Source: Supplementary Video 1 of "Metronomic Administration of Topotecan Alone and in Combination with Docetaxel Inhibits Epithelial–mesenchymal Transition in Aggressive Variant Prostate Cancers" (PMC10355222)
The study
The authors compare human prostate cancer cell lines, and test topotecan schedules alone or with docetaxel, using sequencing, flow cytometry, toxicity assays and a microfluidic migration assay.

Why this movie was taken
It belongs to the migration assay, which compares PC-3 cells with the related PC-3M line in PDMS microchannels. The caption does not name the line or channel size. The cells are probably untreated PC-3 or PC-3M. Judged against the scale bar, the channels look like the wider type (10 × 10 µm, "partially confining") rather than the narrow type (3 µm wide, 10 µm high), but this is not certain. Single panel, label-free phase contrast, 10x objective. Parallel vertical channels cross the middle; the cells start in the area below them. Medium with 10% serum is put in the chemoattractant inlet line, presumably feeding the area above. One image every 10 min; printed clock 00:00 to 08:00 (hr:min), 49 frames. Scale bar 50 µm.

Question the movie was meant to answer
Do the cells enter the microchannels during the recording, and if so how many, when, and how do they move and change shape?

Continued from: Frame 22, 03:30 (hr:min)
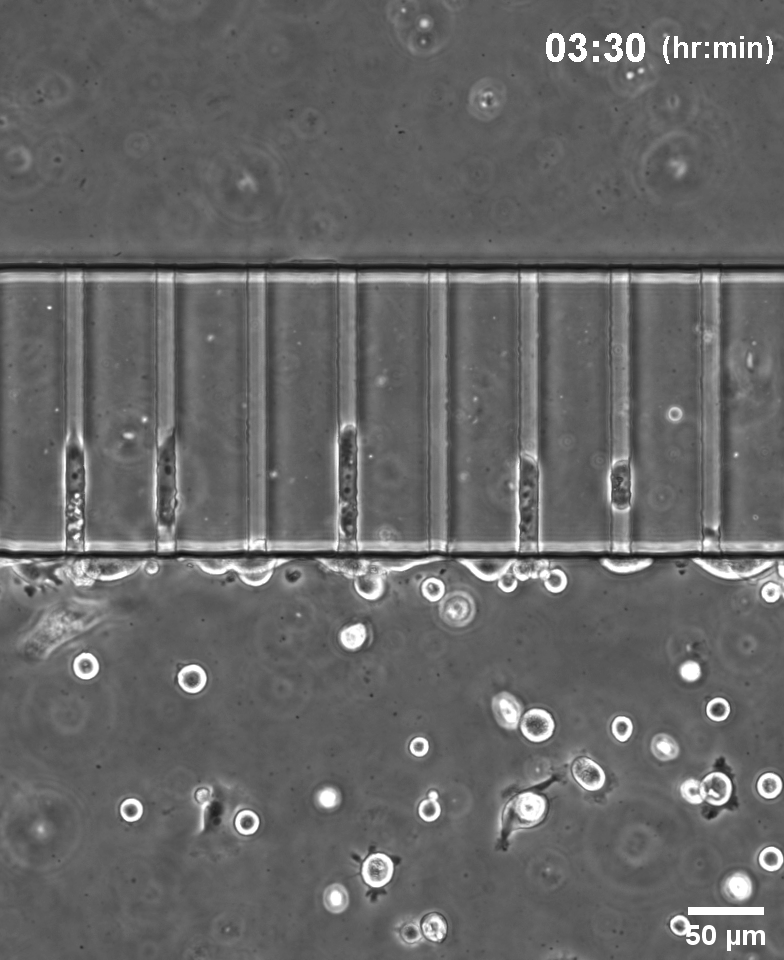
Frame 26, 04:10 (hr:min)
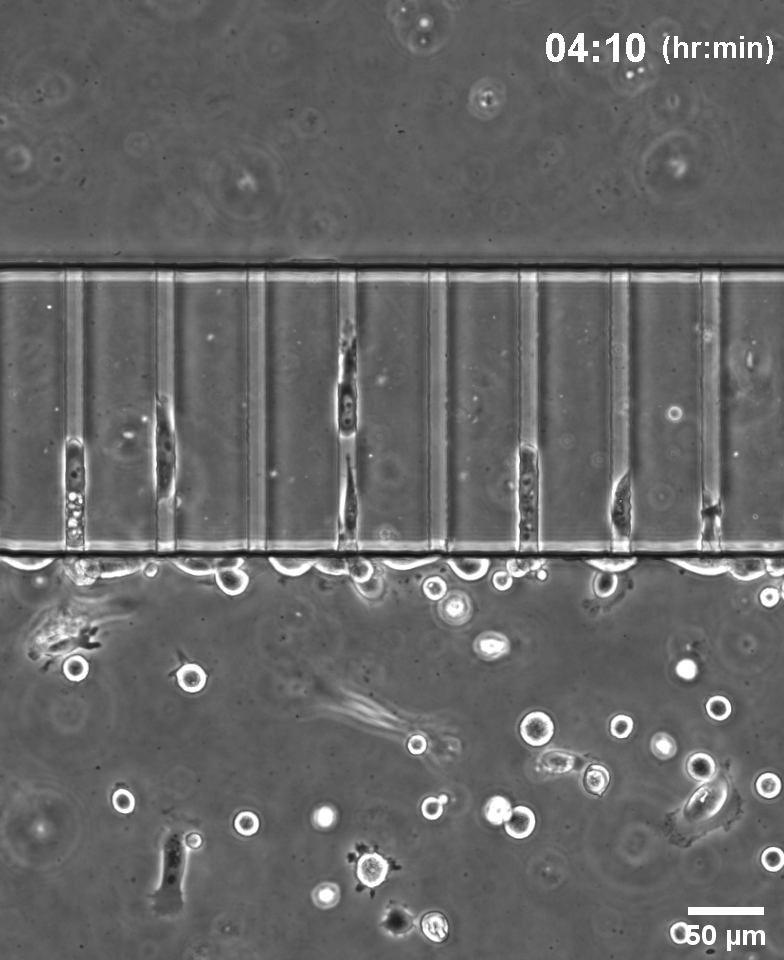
The fourth-channel prostate cancer cell finally couples protrusion to body movement, becoming the third clear whole-body entry. Its front goes from about 80 to 145–150 µm deep (roughly 1.7 µm/min), its rear moving mostly after 03:50 to about 75 µm. Both nuclei travel with it, so the leader is probably binucleate. A tapered, dark body stays behind across a clear gap, probably a follower that made up the rear of the earlier long column, although a shed fragment is possible.

The second cell advances about 20 µm with its rear keeping pace. The seventh retreats until its rear nears the mouth, leaving a tapered end toward the serum side, which suggests reversed polarity. The eighth front reaches about 40 µm; the sixth barely moves. The first also stays put, while the bright granules behind its nucleus become fewer, larger bodies up to 7–8 µm across, perhaps fusing vacuoles.

On the open side, one round cell flattens and stretches beyond 100 µm; its soft focus suggests it is on the chamber roof. Another polarizes and crawls away from the channels, so any serum guidance is not uniform.

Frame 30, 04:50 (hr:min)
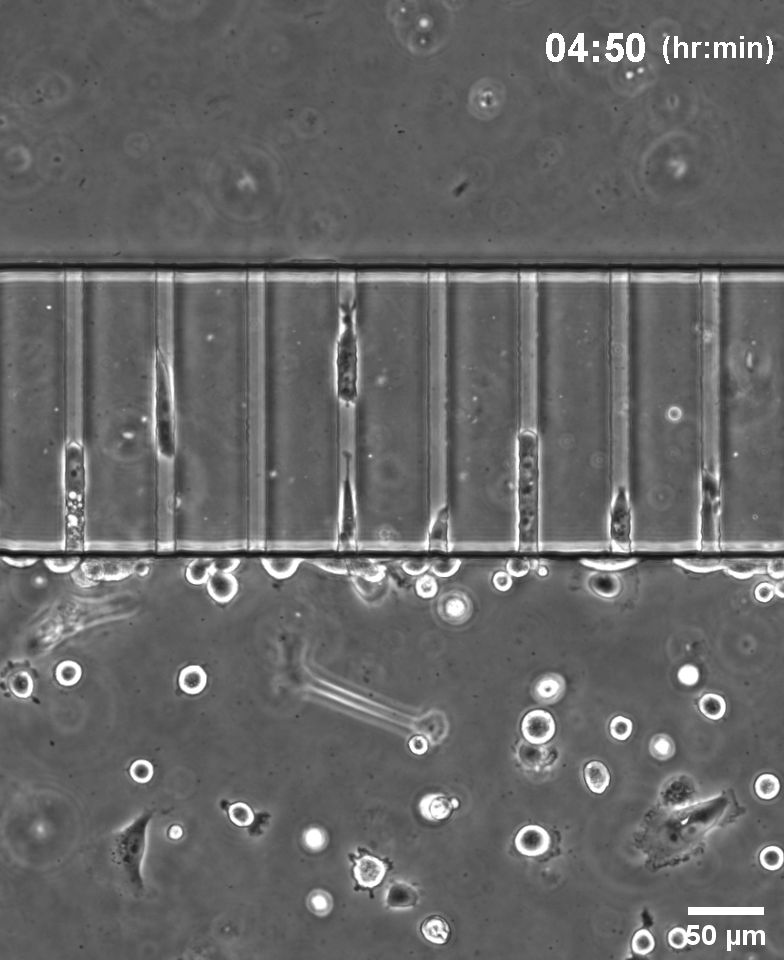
The two leading prostate cancer cells now migrate in different modes. In the second channel, front and rear each advance about 30 µm, near 0.75 µm/min, so protrusion and rear release stay coupled. In the fourth, the rear climbs steadily from about 75 to 97 µm while the forked front fluctuates between roughly 150 and 162 µm. The body is shortening behind an exploratory tip, probably by myosin contraction, and the tip is now about 20 µm from the exit. The follower's bulk slips toward the mouth while its thin tip holds position, which favours a cell over a shed fragment.

The sixth and eighth fronts gain about 10 µm, and a wedge-shaped front enters the fifth along one wall, reaching 30 µm. The seventh rounds and backs up to the entrance, then tapers forward again. No new whole-body entry is clear.

The probable roof cell becomes a taut stalk with flared ends, suggesting opposing lamellae pulling against each other. Near the lower floor, a spindle contracts then respreads, and another cell broadens strongly.

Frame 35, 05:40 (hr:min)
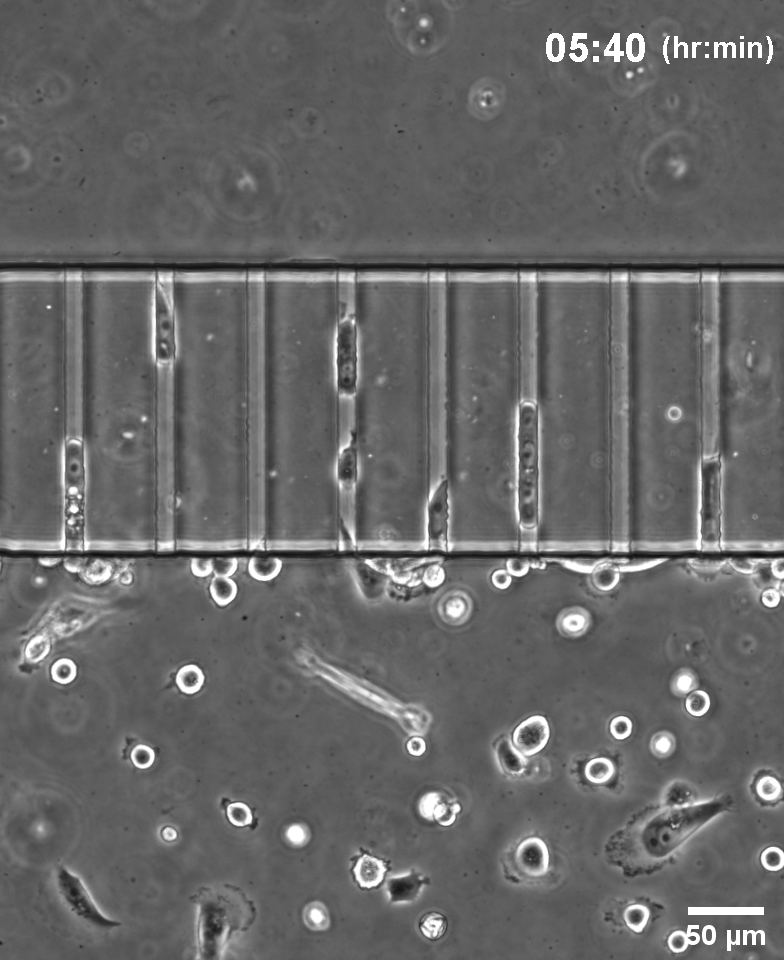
The prostate cancer cell in the second channel has overtaken the fourth-channel leader by keeping its rear moving. Its rear jumps about 20 µm between 05:00 and 05:10, probably as adhesions release under myosin tension, then keeps following until its front is about 10 µm or less from the exit. The fourth-channel leader shortens as its rear gains only about 8 µm and its tip stalls.

The sixth column becomes another clear whole-body entry. Its front advances from about 80 to 100 µm and its blunt rear clears the mouth by 15 µm, at least two nucleus-like ovals lined up inside, so it may be two cells moving end to end. The fourth-channel follower stretches, then gathers into a compact body 45–80 µm deep, supporting a living cell; the dark wedge left at the mouth may be its tail or a third cell. The seventh, once wholly inside, backs out between 05:00 and 05:20, so even full entry is reversible. The fifth and eighth advance.

On the floor, a crescent-shaped cell crawls away from the channels, and the probable roof cell shortens.

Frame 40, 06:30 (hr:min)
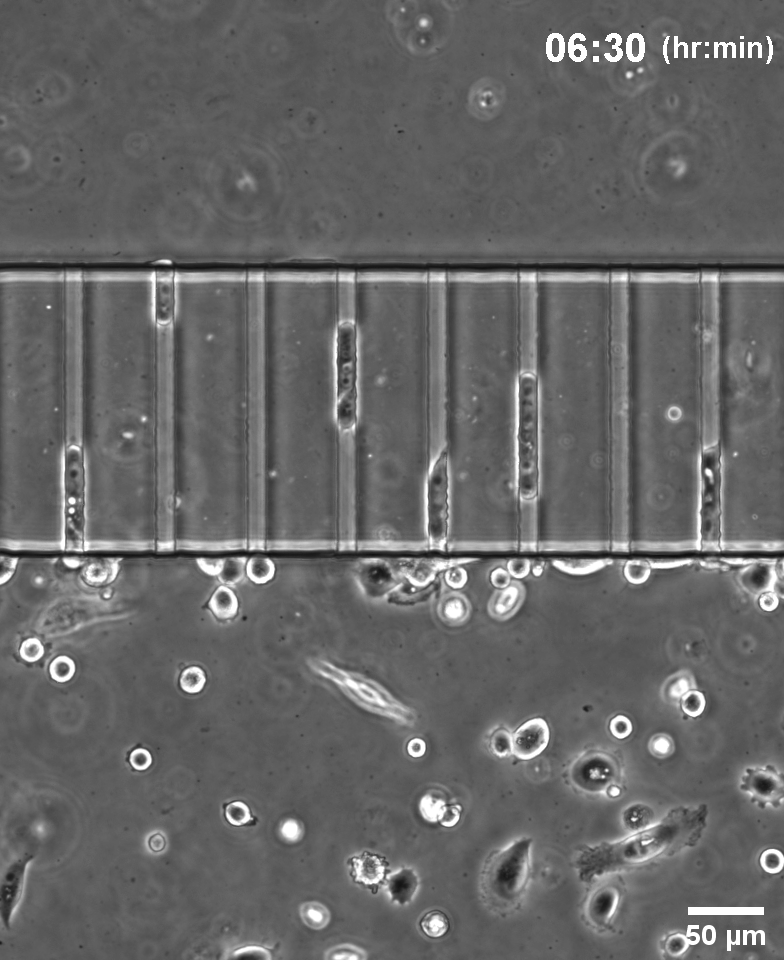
The second-channel prostate cancer cell is the first to reach the serum side. Its rear advances about 18 µm by 06:00, then slows as the front reaches the exit; by 06:30 a bright rounded cap bulges beyond it. About 40 µm of cell remains inside, so emergence has begun but is not complete. The smooth cap suggests the cytoplasm is bulging out once freed from the walls, without yet a spread lamellipodium.

In the fourth channel, the mouth wedge disappears by 06:00 while the follower stretches forward. It touches the leader by 06:10 and packs against it by 06:20, its rear now about 80 µm deep, making it another whole-body entry. The leader's ragged tip has retracted, so being caught has not pushed it onward.

The sixth column's front and rear both advance about 20 µm, showing well-coupled crawling. The fifth front gains about 20 µm; the first slips back as its bright bodies dwindle.

On the floor, a tailed, fan-bearing cell contracts, then extends ruffled lamellae from both ends: its polarity has been reset. A long-rounded cell starts blebbing over its whole surface by 06:20.

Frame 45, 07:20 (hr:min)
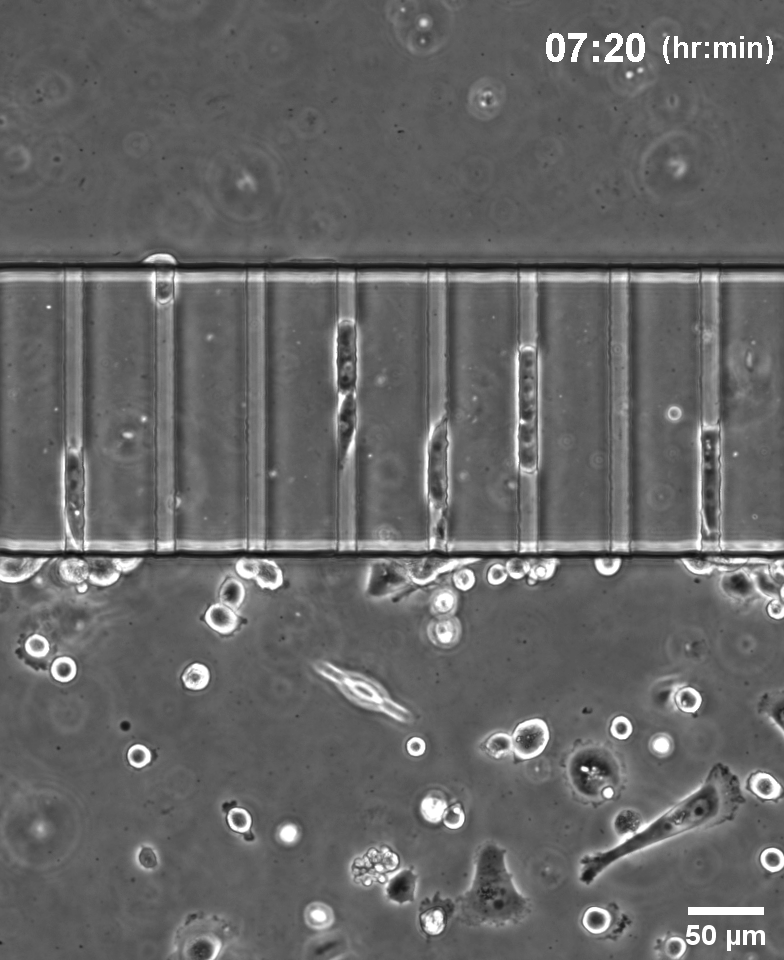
The prostate cancer cell in the second channel is passing its body through the exit. Its rear advances about 15 µm, leaving about 25 µm inside, while the emerged cap widens to roughly 20 µm. The smooth dome suggests cytoplasm is swelling out, with no lamellipodium yet gripping the serum side. The sixth column moves front and rear about 18 µm each, but from 07:00 a bright notch cuts in from one wall between its nuclei, the first sign of a boundary between two cells advancing in step.

The fourth leader stalls. Its follower extends a taper about 25 µm back toward the mouth, suggesting polarity is turning away from the blocked end. The fifth front gains about 20 µm and necks down behind its body; the dark piece there may be its tail or another cell. The eighth front advances about 13 µm as its rear thins, but the first barely progresses.

On the floor, the double-ended cell narrows one lamella into a tail and fans out the other, resolving its polarity. It contains two nucleus-like ovals. The blebbing cell swells into a cluster of round blebs, either myosin-driven blebbing or early apoptosis, unproven without a marker.

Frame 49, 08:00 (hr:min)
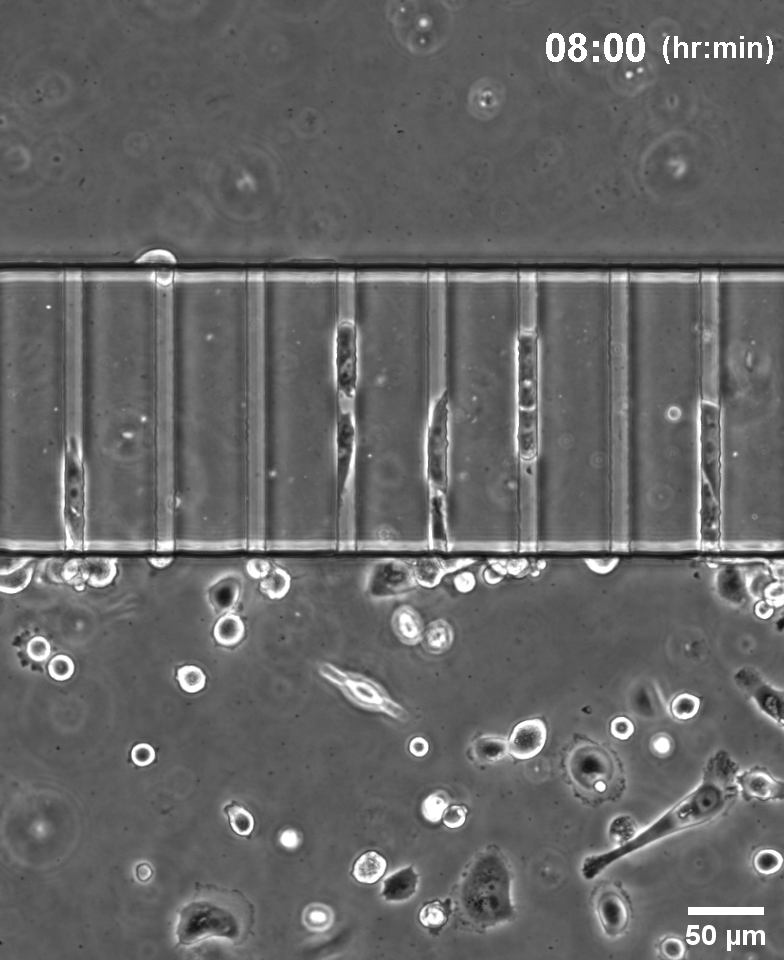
By eight hours, one prostate cancer cell has almost completed the passage: the second-channel cell draws its rear up about 12 µm, leaving only 10 µm or so inside, while its smooth cap widens to about 26 µm and leans sideways. It has emerged without visibly spreading. The sixth column continues more slowly, both ends advancing about 10 µm, and by 07:50 its notch has become a bright line right across. That makes it probably two cells, about 50 and 30 µm long.

The fifth and eighth fronts gain 15–20 µm. By 07:50 the fifth leader's rounded rear lies about 43 µm deep, separated by a bright gap from a dark follower, so it too has entered whole. A slanting boundary divides the eighth's tapered leader from granular cytoplasm behind, probably another pair. In the fourth, a clear gap opens and the follower's taper lengthens toward the mouth, strengthening the case for reversed polarity.

The blebbing floor cell becomes round and compact by 07:40, favouring reversible, myosin-driven blebbing over apoptosis. The long cell's fan narrows as it contacts a neighbour.

Overall, at least six cells entered whole, including the seventh, which backed out, but none has fully exited.

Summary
Prostate cancer cells attach, spread and polarize, and some push into the channels, where progress depends on the rear following the front. Actin protrusion, wall adhesion and myosin contraction probably drive this, though none was labelled. Cells were round at 00:00, many were spread by 01:10, and fronts probed the channels from 00:20. Nuclei were inside channels from 01:10. Most floor cells rounded up by 02:40 while channel cells stayed elongated; some floor cells respread later. The seventh-channel cell was wholly inside by 01:40–01:50 but backed out by 05:20. The second-channel cell entered by 03:30 at about 0.8 µm/min, began emerging by 06:30, and was nearly out as a smooth cap at 08:00. The fourth-channel leader, probably binucleate, twice sent out long processes and pulled them back before its body clearly followed by 04:10, then stalled; a follower reached it by 06:10. The sixth column cleared its entrance by 05:40 and advanced steadily, showing a boundary across it from 07:00. The first cell stayed near its mouth while bright bodies behind its nucleus enlarged, then dwindled, and the third channel ended empty.

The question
Yes, cells enter. Fronts probed all eight channels, and at least six cells entered whole: the seventh (01:40–01:50), second (03:30), fourth leader (probably 01:40, clearly 04:10), sixth (by 05:40), fourth follower (by 06:00) and fifth leader (by 07:50). The sixth column is probably two cells, and the eighth leader is a probable addition at 08:00. Cells elongate to fill the width, alternating between tapered, forked and blunt fronts; they advance, stall or reverse. One has nearly exited. The movie answers entry, timing and shape clearly, but the exact count only partly, because mouths are obscured and some boundaries ambiguous. It cannot show chemotaxis, cell line or the roles of particular molecules.

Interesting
Floor cells rounded up widely between 01:10 and 02:40: the area held by spread cells fell from about 19% of the floor at 00:40 to 5%, then recovered to 11–12%, while channel cells stayed long. A companion wide-channel recording shows a later, milder dip and recovery, so this may be part of early spreading rather than one accident. Confinement may stabilize elongation, or a temperature, pH or flow disturbance may have hit exposed cells; detachment and replacement could contribute. The loss of spread cells is clear, its cause is not. Log conditions, track labelled cells, and add a myosin inhibitor.

Cells may travel in trains. The fourth follower touched the leader by 06:10, then tapered back toward the mouth. In the sixth column two nuclei were visible long before a bright notch at 07:00 became a full line by 07:50, which favours two tightly packed cells over one; late separation of a binucleate cell is not excluded. The fifth and eighth channels end with similar pairs. Nuclear and membrane labels would settle it; ablating leaders would test whether followers are blocked.

The seventh cell's retreat suggests polarity can flip despite serum, and a final count would miss it. Breast cancer cells in comparable microchannels can also enter fully, then reverse and leave by the entrance (PMC11806051). The retreat is clear; its mechanism is not. Image labelled actin and myosin with serum reversed or uniform.

